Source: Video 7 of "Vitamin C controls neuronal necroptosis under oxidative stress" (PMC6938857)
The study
The authors load cultured neurons and neuronal cell lines with vitamin C (ascorbic acid, AA), apply brief oxidative stress with hydrogen peroxide so that AA is oxidised inside the cells, and ask how this affects the cells and their survival.

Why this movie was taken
It is the primary-neuron member of a set of live recordings also made in two cell lines. Cells are cortical neurons from embryonic day 17 rats. The paper's protocol for these neurons is 200 µM AA for 36 h, then 50 µM H2O2 for 30 min, then removal of the H2O2; the movie's own caption does not repeat the treatment. Single panel, live confocal imaging (63x oil objective, 37 °C, 5% CO2), recorded as z-stacks over time. White: CellMask, plasma membrane. Red: MitoTracker CMXRos, mitochondria; its signal depends on membrane potential. Blue: Hoechst, nuclei. Green: fluorescent phalloidin in the medium, used as a marker of membrane integrity because it should stay out of intact cells. Frame interval, total duration and scale are not stated for this movie.

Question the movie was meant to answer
Do cell shape, plasma membrane, mitochondrial signal, nuclei and phalloidin entry change over time after the treatment, and if so, in which cells, how and when?

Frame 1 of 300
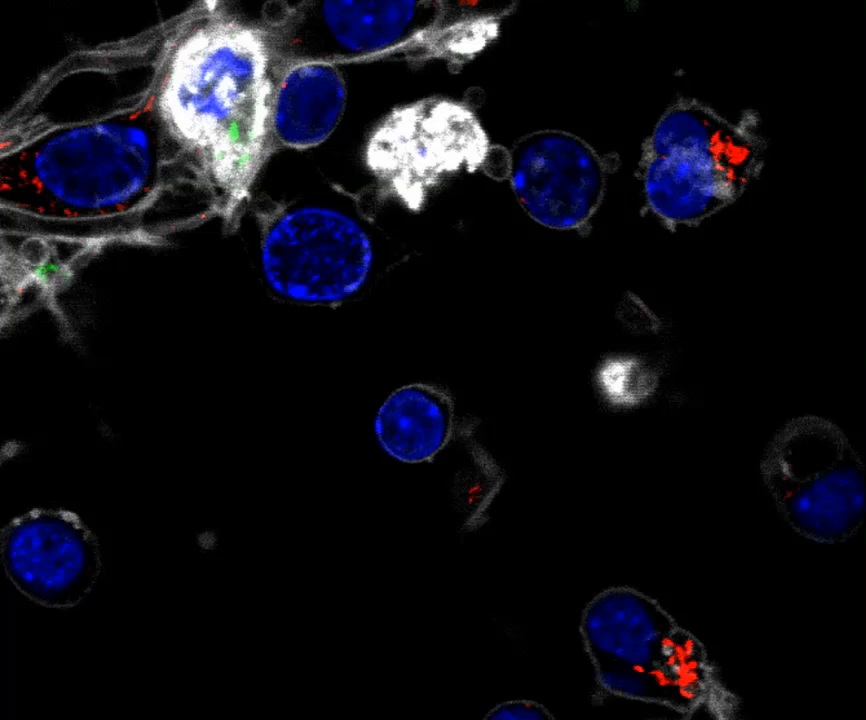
These are embryonic cortical neurons, which normally have a rounded soma, extended neurites and polarised mitochondria that supply the ATP for ion pumping, so the membrane stays intact. Neurons take up ascorbate through SVCT2 and use it as an antioxidant. Peroxide stress oxidises it to dehydroascorbate, which other work proposes is passed to astrocytes for recycling (PMC4126260). The experiment asks what happens when that oxidised form builds up inside them, and whether cells then lose membrane integrity, mitochondrial potential or nuclear structure.

The culture is already mixed at the start. Most somata keep a thin, continuous CellMask outline around a nucleus with discrete Hoechst foci and no phalloidin inside, so their membranes appear intact. Strong MitoTracker signal is confined to a few cells: an elongated neuron in the neurite bundle, one with a lobed nucleus, and one with a short process (the tapered neuron). Elsewhere it is sparse, from low potential or because mitochondria lie outside this plane.

Two cells are flooded with CellMask, one beside the bundle with phalloidin patches inside, so these have probably already lost their barrier. Several others bear small round blebs, suggesting stress, though recent plating or earlier damage could look alike. Few neurites show away from the bundle, but this section cuts through nuclei and may pass above them. Whether the treatment caused any of this cannot be judged from one frame.

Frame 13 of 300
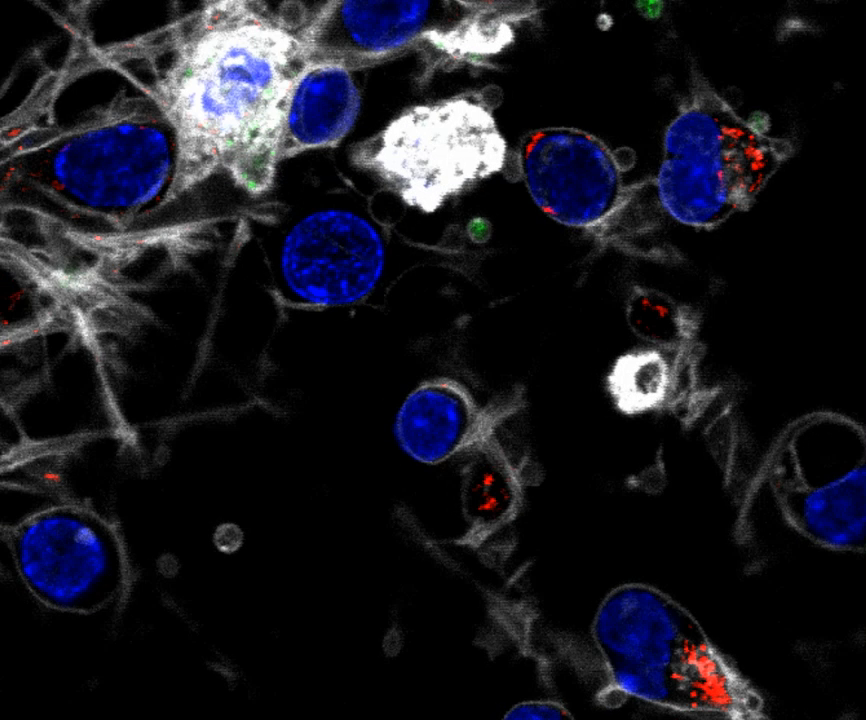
The neurons show no new barrier injury, but one is already losing mitochondrial signal. In the elongated neuron of the bundle, MitoTracker shrinks to about a third of its first extent, while it holds in the tapered neuron and increases in the rounded (oval) neuron next to a CellMask-flooded cell, whose polarised mitochondria come into view squeezed around its nucleus. Potential may be falling in the elongated neuron, but the level at which the cells are sectioned is changing too.

Neurites and cell bases come into view across the field together, in steps with almost no change between them. That fits a plane nearer the substrate better than rapid outgrowth: apparently bare somata prove to have processes, with a spread, branching mesh beside the bundle and fine CellMask-lined strands elsewhere.

Intact-looking somata still exclude phalloidin, and their nuclei are not obviously condensed. Phalloidin marks a few small round bodies between cells and, faintly, a bleb on the cell with the lobed nucleus. These are probably leaky blebs or fragments holding actin, though they may have lain out of plane before.

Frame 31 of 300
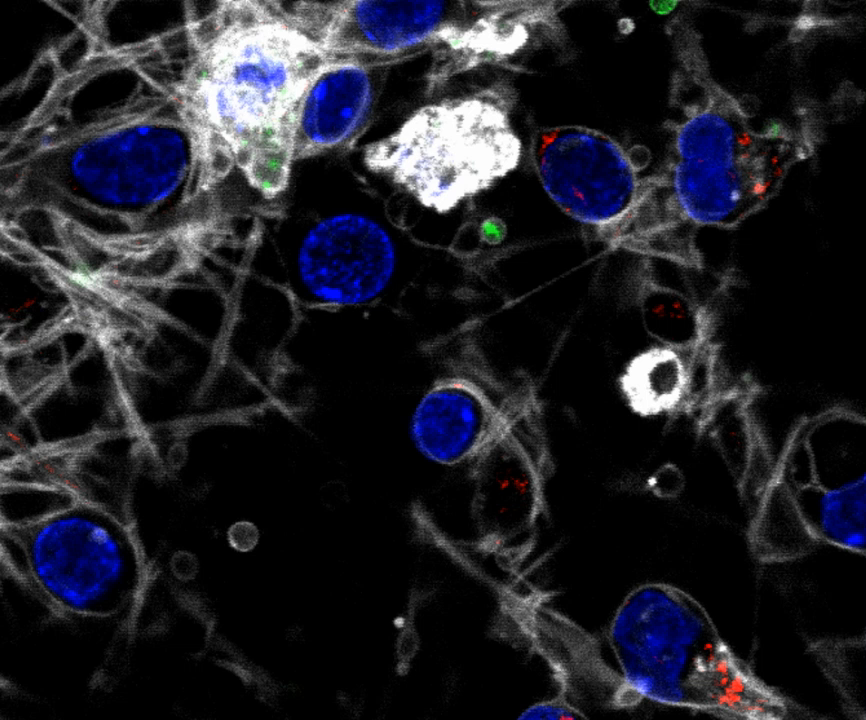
The neurons' barriers still hold, while MitoTracker signal falls in several cells at different rates. The elongated neuron of the bundle loses nearly all of it. In the neuron with the lobed nucleus, a dense cluster thins to a few spots; the tapered neuron keeps about half of its cluster, and the two small nucleus-free profiles dim stepwise. The oval neuron keeps its signal, with mitochondria now also visible across its nucleus. Falling potential could do this cell by cell. The sectioning level may contribute, since it is still moving toward the substrate, with more neurites and a fine straight strand coming into view together. Uniform bleaching fits less well. Depolarisation is therefore possible, not shown.

CellMask spots now sit among the mitochondria of the tapered neuron and beside the lobed nucleus, probably endocytosed membrane.

Phalloidin brightens in the round body below the CellMask-flooded cell, concentrating on one side, which suggests continuing dye entry and actin binding in a leaky fragment. Intact-looking somata still exclude it, and their nuclei show no clear shrinkage or collapse.

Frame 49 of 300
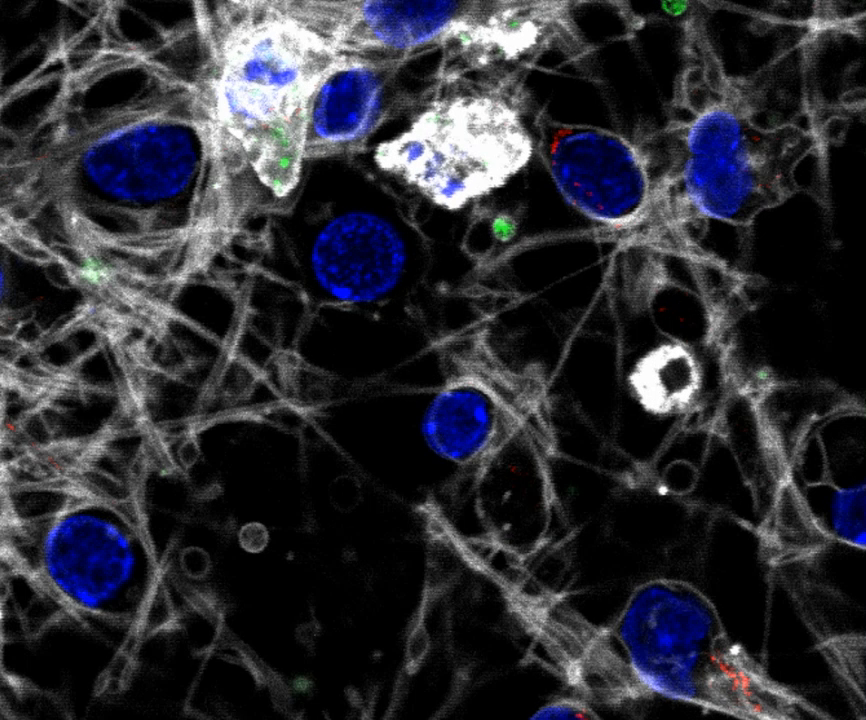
The neurons still keep phalloidin out of their intact-looking somata, but mitochondrial signal becomes more uneven between cells. In the neuron with the lobed nucleus, MitoTracker thins progressively to a few faint specks while the CellMask outline of its cytoplasm remains. It also almost vanishes from the two nucleus-free profiles. The oval neuron keeps its cluster, and the tapered neuron's clump gives way to a thinner string. This difference argues against uniform bleaching alone and leaves local depolarisation possible. But neurites keep appearing across the field and the lobed nucleus blurs, so the section is probably still descending and may simply be leaving those mitochondria behind.

Phalloidin becomes clearer in a patch within the neurite bundle and in small spots in the bright debris and among neurites, probably exposed actin in damaged neurite segments or fragments. Hoechst clumps stand out more in the second CellMask-flooded cell, consistent with a disrupted nucleus in an already dead cell, though depth could reveal them too. Other nuclei show no clear collapse.

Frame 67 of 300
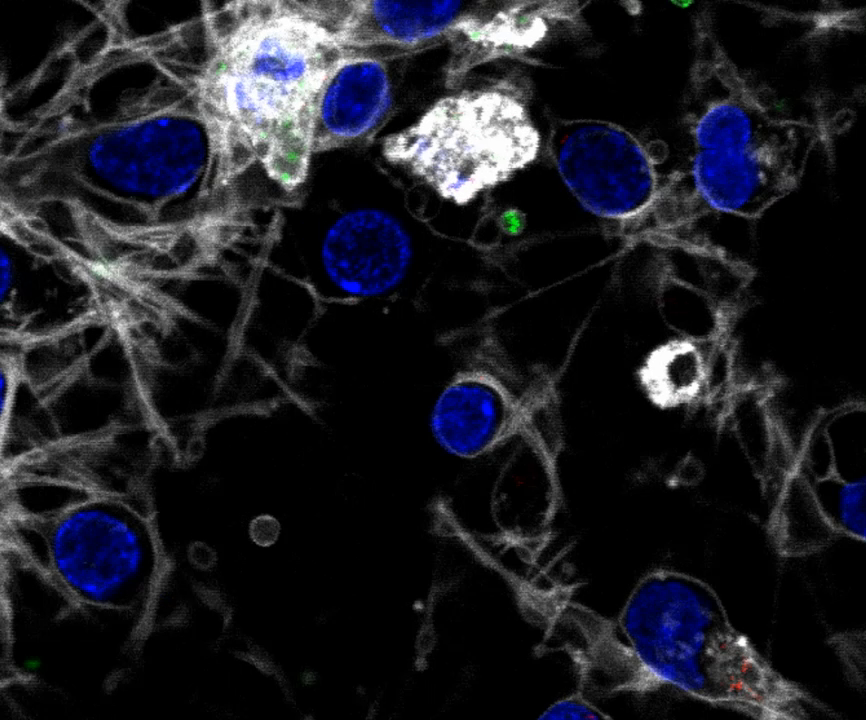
The neurons still keep their barriers, but MitoTracker loss now reaches the oval neuron, whose cluster dwindles stepwise to a faint spot. The tapered neuron's string breaks into scattered specks. Fine neurites, including the straight strand, fade together across the open areas without visibly retracting, while round blebs reappear and the lobed nucleus sharpens, so the section has probably moved back away from the substrate.

That weakens my earlier idea that descent left the lobed-nucleus neuron's mitochondria behind: its dense cluster does not return. Depolarisation becomes more plausible, though bleaching and an imperfect match of planes remain alternatives.

Where mitochondria were seen in the lobed-nucleus and tapered neurons, grainy CellMask spots now accumulate, probably endocytosed membrane or dye reaching internal membranes. Phalloidin breaks into patches within the leaky round body but stays out of intact-looking somata, and their nuclei do not collapse. Any mitochondrial decline therefore precedes detectable phalloidin entry in these cells.

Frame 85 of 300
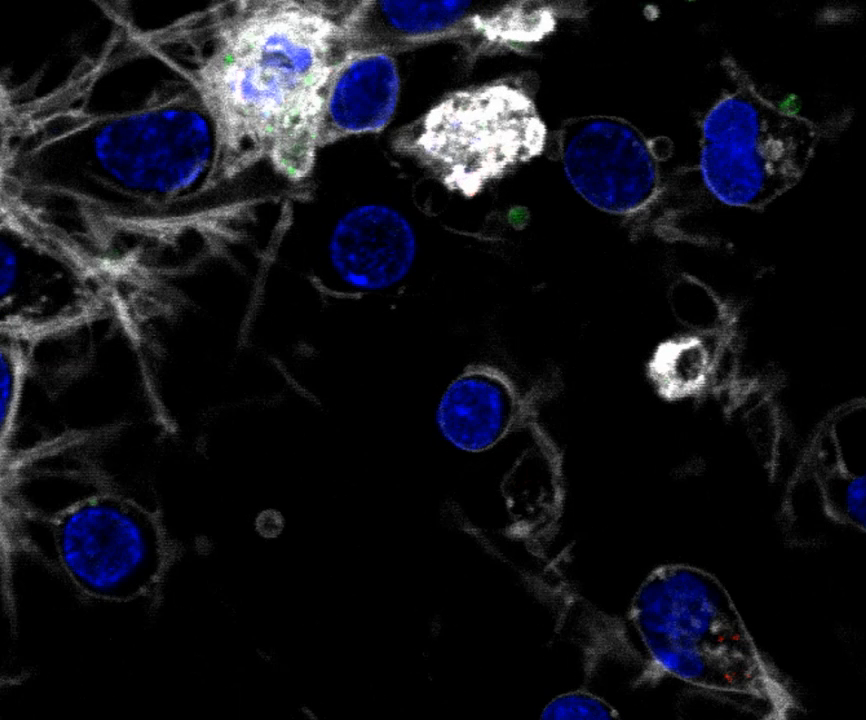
The neurons still hold their barriers, and their mitochondrial signal has not recovered. The oval neuron loses its last MitoTracker speck, the tapered one keeps only scattered specks, and the lobed-nucleus neuron's cluster stays absent. Neurites have become sparse again, so the section is probably nearer its starting level, making focus a weaker explanation. The loss probably is real, but it is not yet proof of depolarisation: CMXRos binds protein thiols and can be partly retained after potential falls, and it also bleaches.

CellMask grains gather beside the lobed nucleus and appear in the nucleus-free profile under the small round neuron, consistent with continued membrane internalisation, though plane could contribute.

Phalloidin gradually marks a small bleb against the lobed-nucleus neuron but not its cytoplasm. The bleb is probably leaky and sealed off from the soma, or returning to view, since it was faintly labelled earlier. The leaky round body dims, probably through plane or bleaching. No nucleus clearly condenses.

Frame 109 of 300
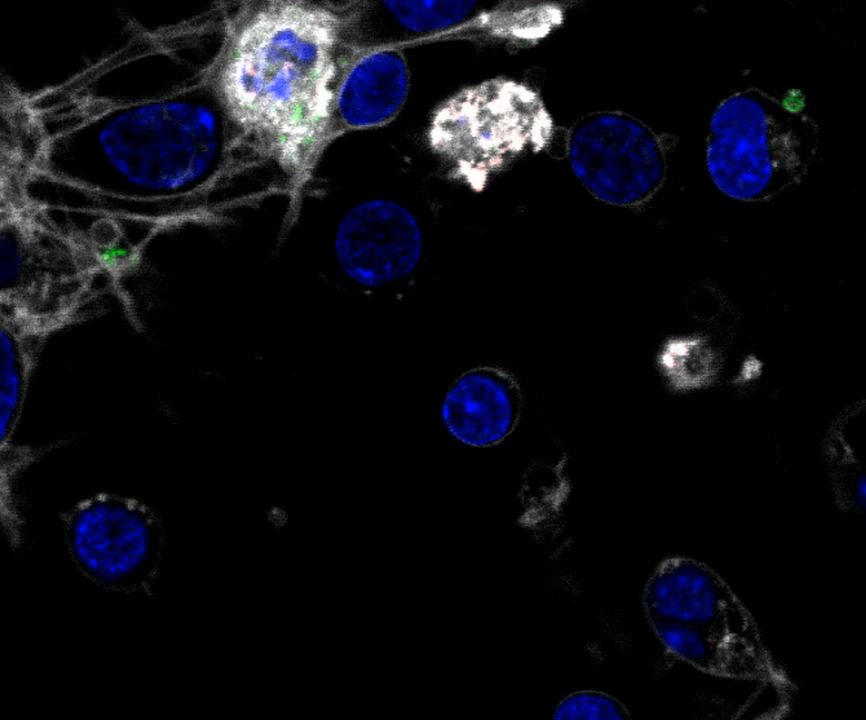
The neurons still hold their barriers, while the last mitochondrial signal disappears. The section has risen back to about the level of frame 1: neurite coverage, the two-part nucleus of the tapered neuron and the nucleus of the elongated bundle neuron look much as they did then. At that level these two neurons and the lobed-nucleus neuron carried dense MitoTracker; now no intact-looking neuron shows any network. Plane therefore cannot explain the loss, and because it came at different times in different neurons, uniform bleaching is a poor explanation too. Depolarisation is probable, though CMXRos can stay bound after potential falls (PMC11083894), so it is an imperfect gauge. Pinkish grains in the CellMask-flooded cells are probably CMXRos bound to dead protein, or channel overlap, not working mitochondria.

In the tapered neuron, CellMask grains now lie around small rounded, vacuole-like spaces, and beads line one edge of the rounded neuron below the bundle. Both suggest internalised or reorganised membrane. The tapered nucleus is probably folded rather than fragmented.

Hoechst is fading in the neuron with the large round nucleus below the flooded cells (the pale-nucleus neuron) but not in the small round neuron, so its chromatin may be changing.

Phalloidin builds up in the neurite-bundle patch and sharpens in the bleb by the lobed-nucleus neuron, consistent with binding to exposed actin, though plane may contribute. The leaky round body leaves view.

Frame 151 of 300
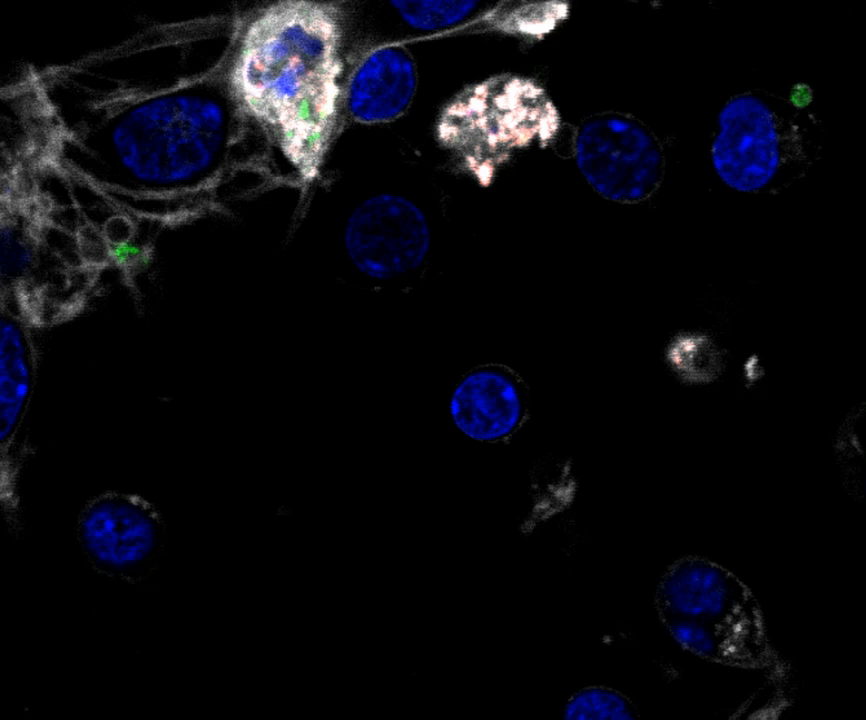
The neurons change slowly: intact-looking somata still exclude phalloidin, none regains a MitoTracker network, and no nucleus collapses. One nucleus does change. In the pale-nucleus neuron Hoechst drops by about a third while its profile hardly shrinks and the small round neuron's Hoechst holds steady, so bleaching alone is unlikely. Chromatin there may be loosening or releasing dye, though section level could contribute.

Dead material differs. MitoTracker grains gradually become more distinct in both CellMask-flooded cells and in the bright debris. This is probably CMXRos bound to exposed protein thiols, perhaps including dye released by depolarised neurons, rather than recovered potential. The increase makes bleaching alone a weaker explanation for the loss in neurons, though dead cells may simply take up fresh dye.

In the flooded cell beside the bundle, phalloidin gathers into denser patches, consistent with continued binding to accessible actin. The tapered neuron's vacuole-like spaces give way to loose CellMask grains, so swollen endosomes are not supported; its two Hoechst lobes stay stable, favouring a folded nucleus.

Neurites and soma outlines thin together as the flooded cell narrows, suggesting a slightly higher section rather than retraction or membrane loss.

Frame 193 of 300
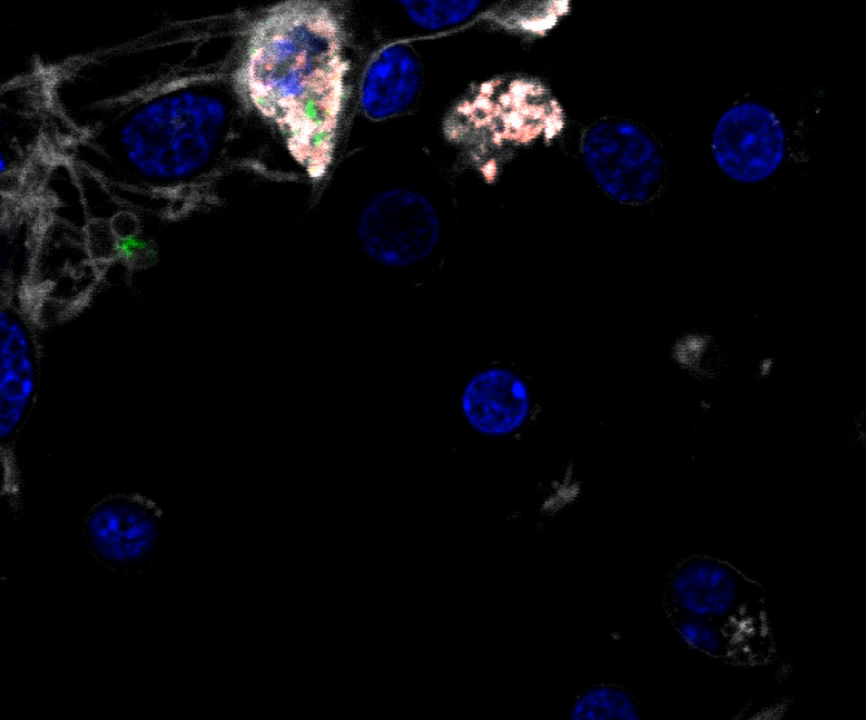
The surviving neurons remain in the same slow state: none regains a MitoTracker network, no phalloidin enters an intact-looking soma, and no nucleus condenses. Their CellMask outlines keep thinning to faint, beaded traces, while grains persist inside the tapered neuron. Continued internalisation could contribute, but bleaching or a higher section would also thin the outlines.

The pale-nucleus neuron changes most. Its Hoechst keeps falling while the small round neuron's holds, and fragments of its CellMask outline now lie farther from the nucleus than before, with clear space between. Early soma swelling is possible, though a changed plane could also widen the gap.

The lobed nucleus gradually becomes round, and its neighbouring phalloidin-marked bleb and CellMask grains fade almost completely. Moving beyond the indentation and the bleb probably explains this better than nuclear remodelling or bleb repair. The bright debris shrinks to a small profile and loses its grains with it, so it too is mostly leaving the section.

In both flooded cells, MitoTracker grains strengthen against CellMask, supporting CMXRos retention on dead-cell protein. Phalloidin persists in the neurite-bundle patch and the flooded cell beside it, yet the second flooded cell shows none. Exclusion is therefore imperfect evidence of an intact membrane: a leaky cell may lack accessible actin in this section.

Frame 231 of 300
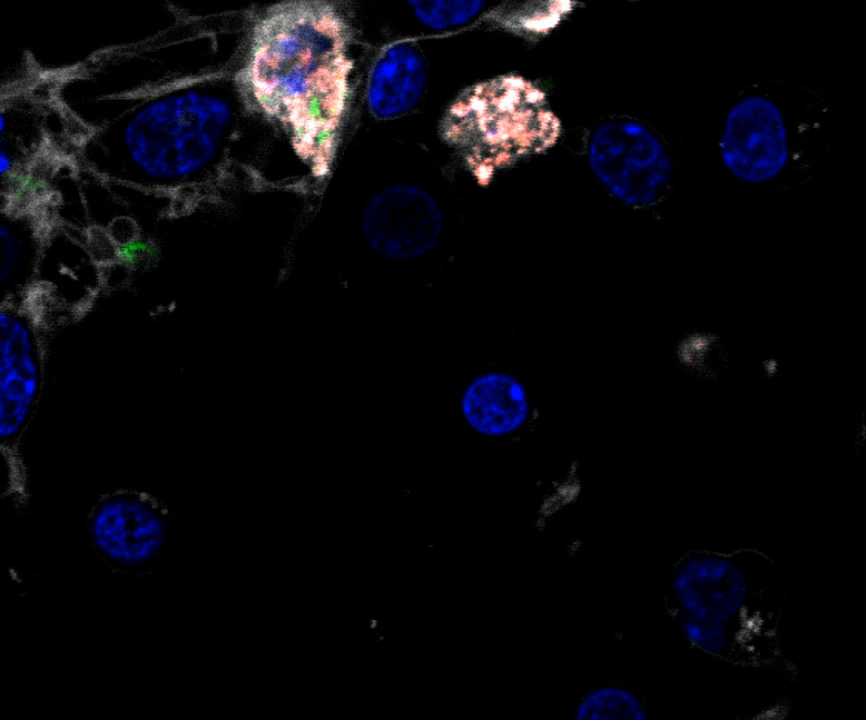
The tapered neuron begins to swell. From about frame 211 its outline lifts beside the CellMask grains into a rounded, clear bulge, and its two Hoechst lobes merge into one broader, dimmer nucleus about a third larger in profile, with its total Hoechst nearly unchanged. Most neighbouring nuclei change by less than a tenth and neurite coverage stays nearly level, so plane alone is unlikely. The probable process is water entry as ion pumping fails, with the nucleus unfolding as it swells; the rejoined lobes support a fold rather than fragmentation.

A small shift back toward the substrate remains likely: CellMask grains return beside the lobed nucleus, its round profile becomes oval, and a thin process below the flooded cell comes into view. No MitoTracker network reappears in any intact-looking neuron.

The pale-nucleus neuron keeps losing Hoechst, and the faint outline around it lies still farther from the nucleus, consistent with slow swelling.

Phalloidin gains a second patch in the neurite bundle, probably exposed actin in damaged processes coming into view. A trace also appears at the second flooded cell's edge, too weak to show entry. Intact-looking somata still exclude it, and their nuclei do not condense.

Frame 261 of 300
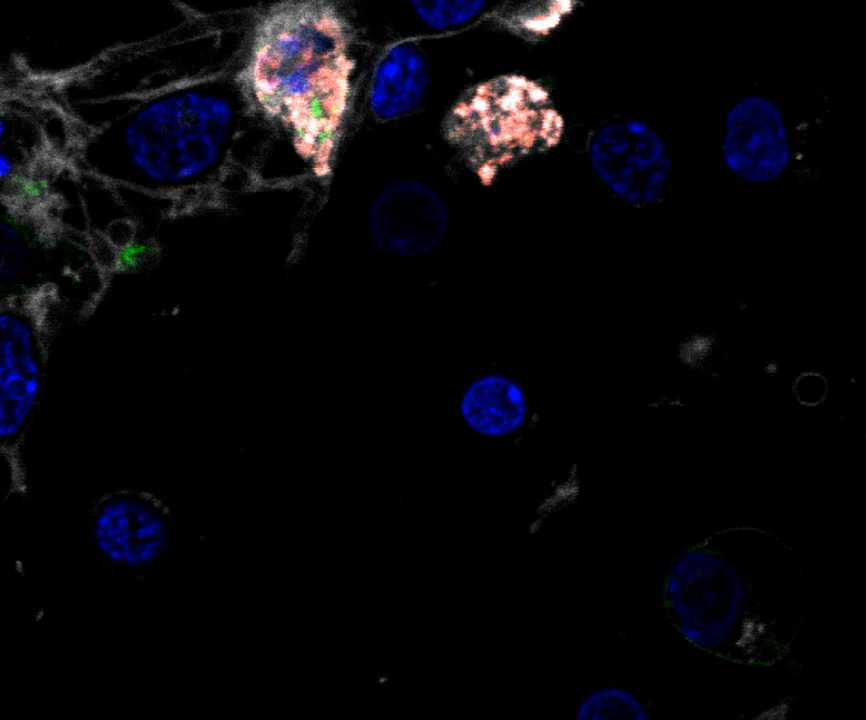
Two somata now lose their barrier, after swelling is well advanced in the tapered neuron. Its folded nucleus has rounded by frame 241 and its membrane balloons into a wide bulge by 251. Between 229 and 253 its nuclear profile grows by about two fifths while total Hoechst barely changes, so it dims mainly because the dye spreads, not because chromatin is lost; neighbouring nuclei grow far less, so plane alone is a weak explanation. Phalloidin appears as traces from about 253 and as a thin rim along the cell border at 261.

The probable process is failing ion pumping and water entry, then a leak large enough to admit phalloidin, which binds cortical actin. The rim skips most of the bulge, suggesting a bleb detached from the cortex. The nucleus does not condense, which resembles necrotic, oncotic death more than classical apoptosis. MitoTracker was lost here long before this entry.

The second soma, around the dim nucleus within the bundle, leaks first: diffuse phalloidin grains enter its cytoplasm by about 247 and increase to 261. Entry is therefore not simultaneous, even in the same dish. Most other somata still exclude it.

